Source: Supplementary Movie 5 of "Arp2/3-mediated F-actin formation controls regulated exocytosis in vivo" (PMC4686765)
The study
The authors dissect salivary glands from third-instar Drosophila larvae, keep them alive in culture, and film single large secretory granules (3-8 µm across, filled with mucin cargo) as they release their contents at the apical plasma membrane. They ask what the actin cytoskeleton does in this process.

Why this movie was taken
It is part of the basic description of actin during normal secretion, with no drug or knockdown described. The gland expresses Lifeact-GFP, which binds F-actin. Confocal stacks were taken over time and turned into a computed 3D surface (Imaris). White is the rendered surface of the Lifeact signal in the immediate vicinity of one granule; the granule's membrane and cargo are not labelled, and black means no rendered actin signal. Single panel. The printed clock runs from 00:00:00 to 00:00:55, read here as h:min:s; there are about 14 distinct time points. Scale bar 3 µm.

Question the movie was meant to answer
How is F-actin arranged in three dimensions around a single granule during secretion, and does that arrangement change, where and when?

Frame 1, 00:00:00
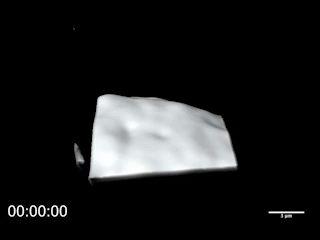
The larval salivary gland cell is packed with large mucin-filled granules, which it delivers to its apical plasma membrane, where each must fuse and push a viscous cargo into the lumen. Beneath that membrane lies a cortical F-actin network. In this and other exocrine glands, granules that have fused can acquire their own actin coat, and myosin often joins it. Such a coat is thought to stabilise the large fused membrane, keep it from swelling or flattening uncontrollably, and help squeeze the cargo out. Lifeact-GFP reports only F-actin here, so the movie asks whether filaments gather around one granule, on which side, and how fast. Granule fusion and cargo release would have to be inferred.

At the start, F-actin forms one continuous sheet about 12 µm across, most likely the apical cortex, with straight borders that probably come from cropping the volume. No shell, ring or cup the size of a 3-8 µm granule rises from it, so the granule has either not fused or not yet recruited detectable actin. Two shallow dips interrupt the sheet; they could be locally thinner cortex or ordinary unevenness, and do not by themselves mark a fusion site. The surface is thresholded, so sparse filaments around the granule could be missed.

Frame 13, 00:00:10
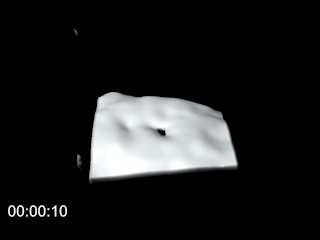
The apical cortex is opening at one spot. The more central of the two dips deepens by 5 s, and by 10 s F-actin there has fallen below the detection threshold, leaving a gap roughly 0.7 µm across while the surrounding sheet stays continuous. The other dip does not break through, so this is a local change rather than a general loss of cortical actin. The earlier dip now looks like a precursor of this gap.

The gap is far smaller than a 3-8 µm granule, a size that would suit a narrow contact or early fusion pore at the apical membrane. Filaments may be disassembling or being pushed aside there, which would remove a barrier between granule and membrane. Since the membrane is unlabelled, clearing could come before fusion or result from it, and a thinned cortex crossing the threshold could exaggerate how abruptly it opened. No actin coat around the granule is detectable yet.

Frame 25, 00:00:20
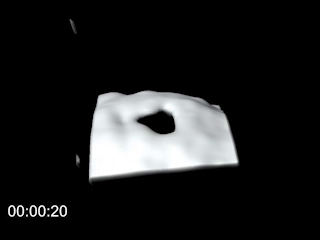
The apical cortex keeps clearing at the same spot. The F-actin-free gap widens from about 0.7 µm to a little over 2 µm by 15 s and about 3 µm by 20 s, reaching the lower end of granule diameters. This steady growth argues against threshold flicker. It also makes my earlier comparison with a narrow pore less apt: the gap more likely marks the area where the granule meets or has joined the apical membrane.

The opening is lopsided, with a point extending along the earlier groove, so the network seems to yield unevenly. The cortex beside it also rises into a low hump, which may mean that the unlabelled granule is bending the membrane it touches or that fused granule membrane is spreading into the apical surface and displacing filaments. Which side of the sheet the granule occupies cannot be told yet. Local disassembly could open the gap too, and Lifeact alone cannot separate these. In other work on this gland, apical F-actin clears at the secretion site around the time the granule fuses, and the coat forms only afterwards (PMC10038153). No thick rim or cup of F-actin is evident here, so coat assembly has either not begun or remains below threshold.

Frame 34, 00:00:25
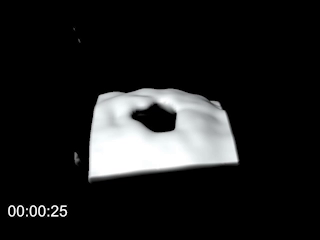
The apical cortex is still opening, now to about 3.8 µm at its widest, within the size range of a single granule. The F-actin border retreats mainly on the far side and along the old groove, while the near border hardly moves. Clearing is therefore still uneven, although the raised far rim could exaggerate the widening in this oblique view.

The gap is becoming more angular, and folds now run from one corner into a cortex that bulges more on that side. This suggests a connected network being deformed, either by membrane bending where a granule docks or fuses or by tension within the cortex; disassembly alone would explain the bulge less well. A faint sliver of F-actin, well under a micrometre thick, shows inside the groove-side corner. It could be the first filaments on granule membrane, but leftover cortex, or cortex beyond the sheet seen through the opening, is equally possible. No continuous coat has formed.

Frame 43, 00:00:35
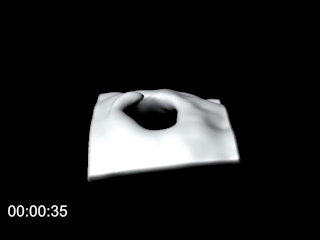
The apical cortex goes on clearing, but more slowly: the opening spans about 4.4 µm at 30 s and 4.7 µm at 35 s, adding less each time than it did earlier. It has lost most of its corners, and the groove-side cortex now forms a thick, overhanging lip. The network may be settling around a rounded membrane joined to the apical surface. Fusion has therefore probably occurred, but only a membrane label or a dye entering from the lumen could show it.

A faint patch of F-actin comes into view beneath the far rim at 30 s and is broader by 35 s, when it joins the rim as a sloping wall. This could be the first part of a coat on the granule. However, its lower edge stays almost where it was while the rim above it retreats, as if the widening gap were uncovering something already there. Cortex curving away beyond the opening, seen from its lumenal face, would look like this. The floor remains free of detectable F-actin, and a near wall would be hidden in this view. No coat can be identified with confidence yet.

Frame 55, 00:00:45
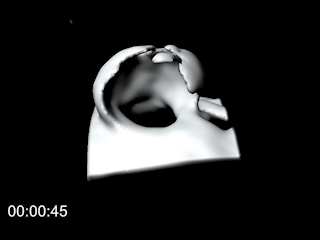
F-actin now surrounds much of a granule-sized space, so a coat has very probably assembled on the granule. At 40 s the cortical rim has only peaked on the groove side, and a single speck of F-actin stands clear of the cortex; by 45 s a curved, hollow shell about 9 µm across fills that region. Its inner wall runs smoothly into the cortex around an opening now about 5 µm wide, as expected if fused granule membrane is continuous with the apical surface. In other work on this gland, the formin Diaphanous nucleates linear filaments on the fused granule, visible within about 30 s of fusion (PMC10501449). Such nucleation could explain the speed, though sparse filaments crossing the detection threshold together would also look sudden.

The shell puts the granule on the side where the rim rose, presumably the cytoplasm. The patch under the far rim has kept its position and is now seen through the opening, separated from the shell by a dark band. It is therefore probably cortex beyond the opening rather than coat.

The shell's ragged, open near side may be uncoated or below threshold. Cortex to one side begins to split at 40 s, before the shell appears, and separates further by 45 s; tension, actin redistribution or another granule could be responsible. Contraction is not yet evident.

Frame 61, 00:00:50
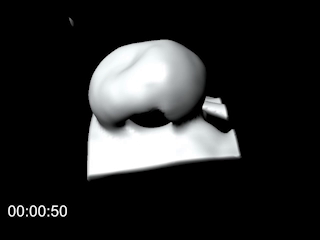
The granule's F-actin coat is now nearly complete. In 5 s, filaments have covered most of the side that lay open at 45 s, turning the ragged shell into a smooth dome over the apical cortex. We are probably looking from the cytoplasm, where a fused granule would stand on the apical surface. The side now filling is one flank of the granule: its crown and upper part are already covered, while a gap remains at its base. On this flank, then, the coat does not simply climb from the cortex. A separate patch between the shell's edges at 45 s has merged into this surface, which fits filaments nucleating across the granule membrane, not only a sheet spreading from the cortex. Simultaneous threshold crossing could still exaggerate the speed.

The gap lies beside the cortex, where the near border of the original opening has barely moved. The dome hides the rest, so its narrower visible part does not show pore closure.

The coat is nearly 10 µm across, slightly wider than the 9 µm shell, perhaps because the new wall thickens its outline. Its shallow crease may be a seam between joined parts or early uneven tension; squeezing is not yet shown.

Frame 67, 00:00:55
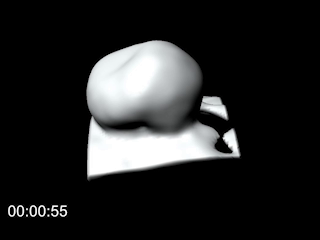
The granule's F-actin coat has now closed down onto the apical cortex, joining it along most of the visible base. At 50 s the opening's near border lay exposed beneath the dome; by 55 s the wall on the split-cortex side flares smoothly into it, leaving only a dark slit farther along that may be a remaining gap or shadow. The coat's last visible part therefore fills in at the base. This closes a gap in the coat wall and does not show pore closure: the cortical opening beneath the dome could still lead to the lumen.

The coat keeps its width of nearly 10 µm and its shallow crease, so filament assembly has outpaced any visible squeezing. In other work on this gland, myosin II reaches such coats after F-actin, and without it fused granules stall (PMC10501449), but the movie ends before that step.

A new hole about 1.4 µm wide nearly isolates a corner of the already split cortex. Local tension, actin redistribution or another granule could explain it, as could thin cortex dropping below threshold.

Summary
The larval gland cell delivers large mucin granules to an apical membrane backed by cortical F-actin, then probably builds a second F-actin structure on each fused granule. At 0 s, the presumed apical cortex is continuous and no coat is detectable. A dip deepens by 5 s and becomes a gap about 0.7 µm wide by 10 s. The gap reaches about 3 µm by 20 s, 4.7 µm by 35 s and 5 µm by 40 s, as filaments are lost, displaced or both. F-actin seen under the far rim from 30 s is probably cortex uncovered by the opening, because it keeps its position and at 45 s lies apart from the coat. By 45 s, a hollow shell about 9 µm across rises from the cortex around the opening. It becomes a nearly closed dome by 50 s and joins most of the visible cortex by 55 s. Such a coat could stabilise fused membrane and support myosin-driven squeezing, as other work suggests, but the dome, nearly 10 µm wide, does not visibly shrink. Fusion is inferred; cargo release and contraction are not shown.

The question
The movie answers the question partly. It shows clearly that F-actin changes from a continuous cortex (0 s), to a cortex with one local opening (20 and 35 s), to a shell continuous with that cortex (45 s), and then a nearly complete dome (55 s). The first gap precedes the first clear coat by about 35 s, and the coat fills in last on its near flank, finishing at the base. The thresholded surface hides sparse filaments, so the coat's true start and speed are uncertain. The dome also hides most of the opening after 45 s. Without membrane or cargo labels, the movie cannot time fusion or show what happens to the pore. In a companion movie from the same study, dye from the lumen enters a granule before its actin coat is detectable, so fusion here probably also came before the shell. This is one granule.

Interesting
The cortical opening grows ever more slowly, to about 5 µm at 40 s, and is no wider at 45 s when the shell has appeared. Other work finds that pores on these granules expand, stabilise and later constrict, and that expansion and stabilisation need branched actin (PMC10501449). Coat assembly might likewise stabilise this opening, or it might simply have reached its limit; an opening in cortical F-actin is also not the membrane pore itself. Confidence is low; filming F-actin with membrane and cargo markers, with and without Arp2/3 or formin inhibition, would test this.

The shell includes a separate patch at 45 s that merges by 50 s, and its near flank is covered above before it closes at the base. Filaments may nucleate at several places on granule membrane, not only spread from cortex. Confidence is moderate to low, because thresholding can create islands; raw intensity at faster sampling, with tagged formin, would help.

Neighbouring cortex begins to split by 40 s, before the shell is detectable, and opens further by 55 s. Because the split comes first, a finished coat pulling on the cortex cannot be its only cause. Early, undetected coat growth may draw on local actin, tension from the clearing site may tear a thin region, or another granule may be arriving. I am fairly sure of the change in the rendered surface, but not its cause. Photoactivated actin could test redistribution, laser cuts tension, and a membrane label a second granule.

